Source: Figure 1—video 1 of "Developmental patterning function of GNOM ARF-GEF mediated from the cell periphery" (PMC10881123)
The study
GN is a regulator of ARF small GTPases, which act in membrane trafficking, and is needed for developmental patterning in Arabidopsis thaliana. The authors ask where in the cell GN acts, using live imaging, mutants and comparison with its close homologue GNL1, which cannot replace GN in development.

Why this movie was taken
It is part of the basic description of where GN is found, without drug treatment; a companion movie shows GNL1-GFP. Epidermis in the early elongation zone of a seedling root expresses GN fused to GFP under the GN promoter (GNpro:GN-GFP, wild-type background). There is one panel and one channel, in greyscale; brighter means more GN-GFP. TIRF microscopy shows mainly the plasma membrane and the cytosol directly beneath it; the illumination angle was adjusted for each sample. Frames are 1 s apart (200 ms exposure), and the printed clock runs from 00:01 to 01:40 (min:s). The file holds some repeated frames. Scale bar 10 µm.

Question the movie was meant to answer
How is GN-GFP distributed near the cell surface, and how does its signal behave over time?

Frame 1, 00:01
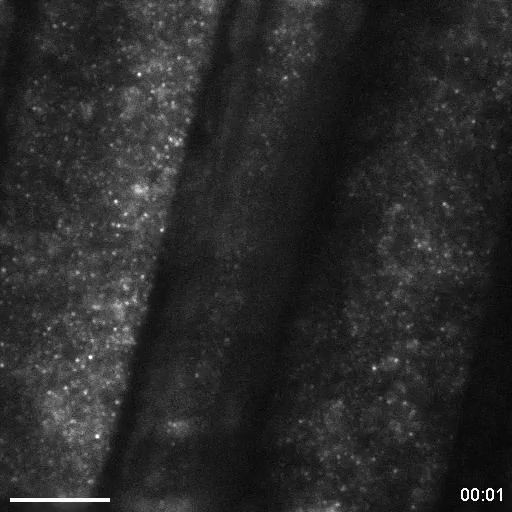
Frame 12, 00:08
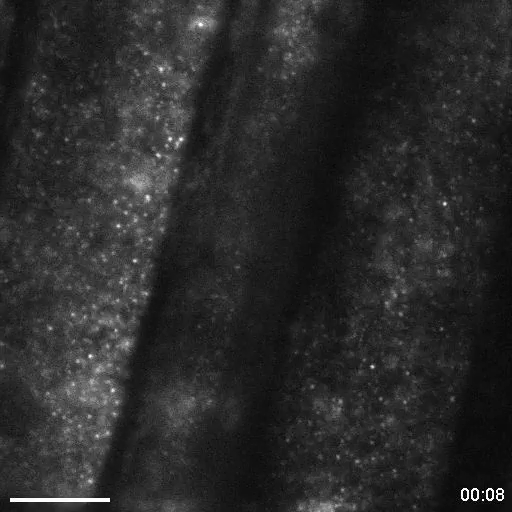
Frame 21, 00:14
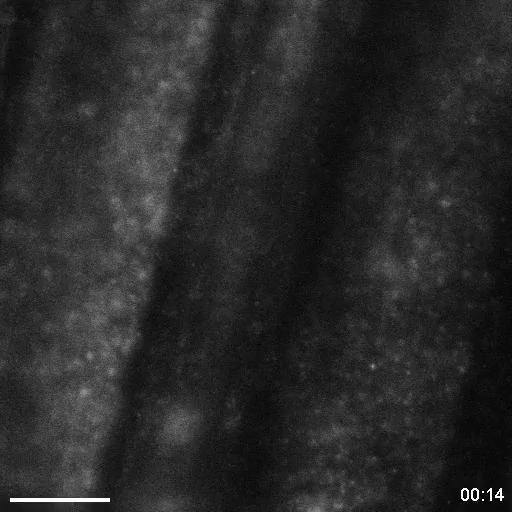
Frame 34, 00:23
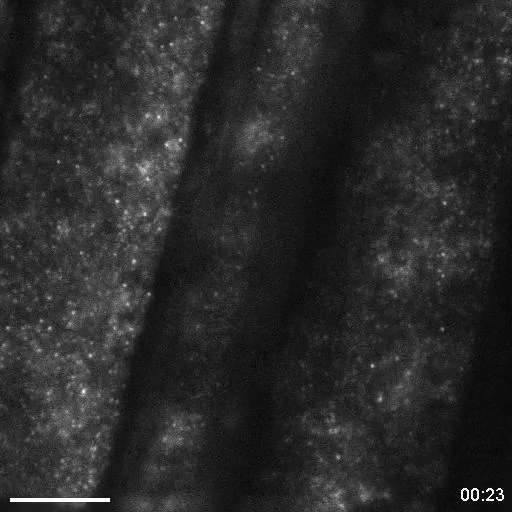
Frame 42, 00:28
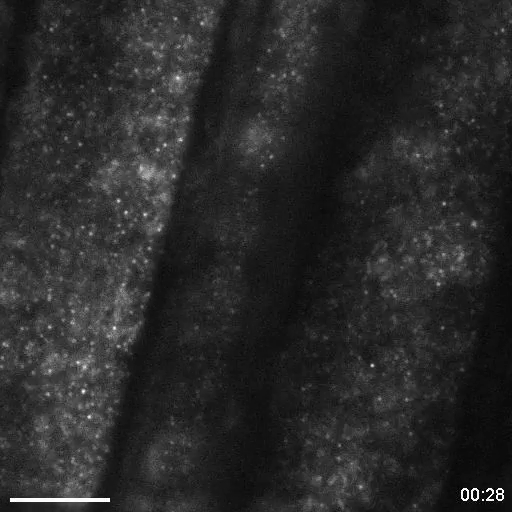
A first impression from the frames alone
One surface site is reloaded with GN many times, in what may be irregular pulses. Seen: the same spot, within about a punctum's width, holds GN at 00:01, is bright at 00:29-00:36 and is refilled around 00:41-00:43. In the contact sheets it also stands out at 00:54, 01:03, 01:11, 01:19-01:20 and 01:40, and it is weak or hard to see between several of these (barely detectable at 00:59). This is more returns than the three bright periods in the summary. Known: ARF-GEFs cycle between cytosol and membrane. Inference: a platform that outlives GN's residence may be recharged, perhaps with a refractory interval or feedback through ARF-GTP. The sheets skip frames and focus resets fall among these times, so a rhythm is only a suggestion. Bodies moving behind the site could also mimic pulses.

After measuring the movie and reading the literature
A lasting GNOM spot that flickers without rhythm
One spot of the plant protein GNOM near the cell surface stays in nearly the same place for 100 seconds and flickers irregularly, with one clear fade of about 2 s that was its own, but no rhythm, and other spots in the same movie also fade and return.

What would decide the question, single-site FRAP or a membrane marker in a second colour, cannot be run on these one-colour films. The tests that could be run went against pulsing.

The first reader saw one GN-GFP spot by the wall of the left cell return many times and suggested it is recharged in pulses. The spot is real, but it hardly ever leaves: it is above background in 92 of the 100 unique frames. Its bright periods lie within about 0.15 µm of each other. In ten fixed 10 s windows it is bright in nine; only 0.14% of positions in that cell do as well, so unrelated puncta landing there are unlikely.

Its brightness varies severalfold over a few seconds, with maxima near the times the reader listed. The early gaps at 10 and 14-18 s fall mostly in a stretch of poor focus. At 59-60 s the spot falls to near background while focus is good and none of 13 other bright sites is low; it is back at the same place by 61 s. At 73 s it drops again, but two of the 13 dip then too. A wider search does not find the spot moved aside at either time.

There is no sign of a rhythm (p=0.42 and 0.94; peak intervals as irregular as in surrogates). Three of 55 sites in this movie look rhythmic at p<0.05, where 2.8 are expected, and none of four other movies shows an excess. Nor are the dips special: a trace with this site's own variance and memory reaches as low a minimum 64% of the time. The site is steadier than 80% of the 55 measured.

Dips occur in 6 of 14 bright sites here, 21 of 83 in GNfwr, 15 of 29 in mock hypocotyl and 0 of 3 in a small two-colour movie. Two of three GNfwr dips viewed closely were sideways wander; the third flickered in place, so the flicker does not need Golgi label. Two results resist a purely optical account: the 59 s fade is not shared, and the trace follows field focus only weakly (r=0.35).

The paper already calls these puncta stable and long-lived, and its kymographs, including Figure 2 supplement 1, show uneven 100 s tracks. It did not measure brightness over time, and it says its setup cannot fix how far the puncta lie from the membrane. A small inward movement could therefore mimic unbinding. Persistence and irregular flicker are seen; their cause is untested. Repeated pulsing is not supported.

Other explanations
(1) True release and reloading of GN at one platform, no rhythm: about 0.1. For: the 59-61 s event is local (0 of 13 others low), returns within 1-2 s to the same place; only 0.18% of random positions hold a peak >70 at 61-63 s. Against: one clean event; the trace statistics do not need separate events; brief axial movement would look the same. (2) Feedback or refractory pulsing: about 0.03. Against: 3 of 55 sites at p<0.05 (2.8 expected); 4 of 146, 3 of 73, 1 of 17, 1 of 13 in other movies. (3) Field focus alone: explains 14 and 17 s; not 59 s; r=0.35. (4) Bodies behind cause the bright peaks: weak, as correlation with the ring is 0.29 and fitted width stays near 1.5 px. A dark rounded area abuts the site at 58-59 s, so a passing body may cause that dip; ring brightness there was near usual (79-81). (5) Unrelated puncta landing there: unlikely (0.14%). (6) Video compression: surrounding texture falls from about 8-9 to 5-6 from 59 s on, whether the site is bright or not; unlikely to make the gap but cannot be excluded as a contributor.

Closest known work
Nearest: PMC10881123 (opened): same structures, same stability, kymographs with uneven brightness. Left as new: only a measurement that one site's flicker is irregular, with one short, unshared fade. PMC5943408 (opened): in animal cells the related GEF GBF1, ARF1 and CDC42 build up at endocytic sites in TIRF; one accumulation per event, not a standing site. PMC13714605 (opened at GNOM, TIRF and 'punct' passages): review, no GN pulses there. PMC6758843 (abstract only): GEF-effector feedback can give complex GTPase dynamics. PMC8748900 (abstract only): GNOM and PRAF/RLD in polarity.

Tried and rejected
Rhythm: a 9-11 s spacing looked possible by eye after 30 s; spectra, interval CV and surrogates rejected it. Same-place test with windows picked on the target: circular, replaced by fixed windows. Dips as discrete events: depth and number match AR(1) flicker. Every dip as unloading: rejected, since two of three GNfwr dips viewed were wander. Local focus from nine neighbours: too noisy. Clathrin channel: 2 sites only. Coordinated flicker of close neighbours: correlation 0.03 under 30 px.

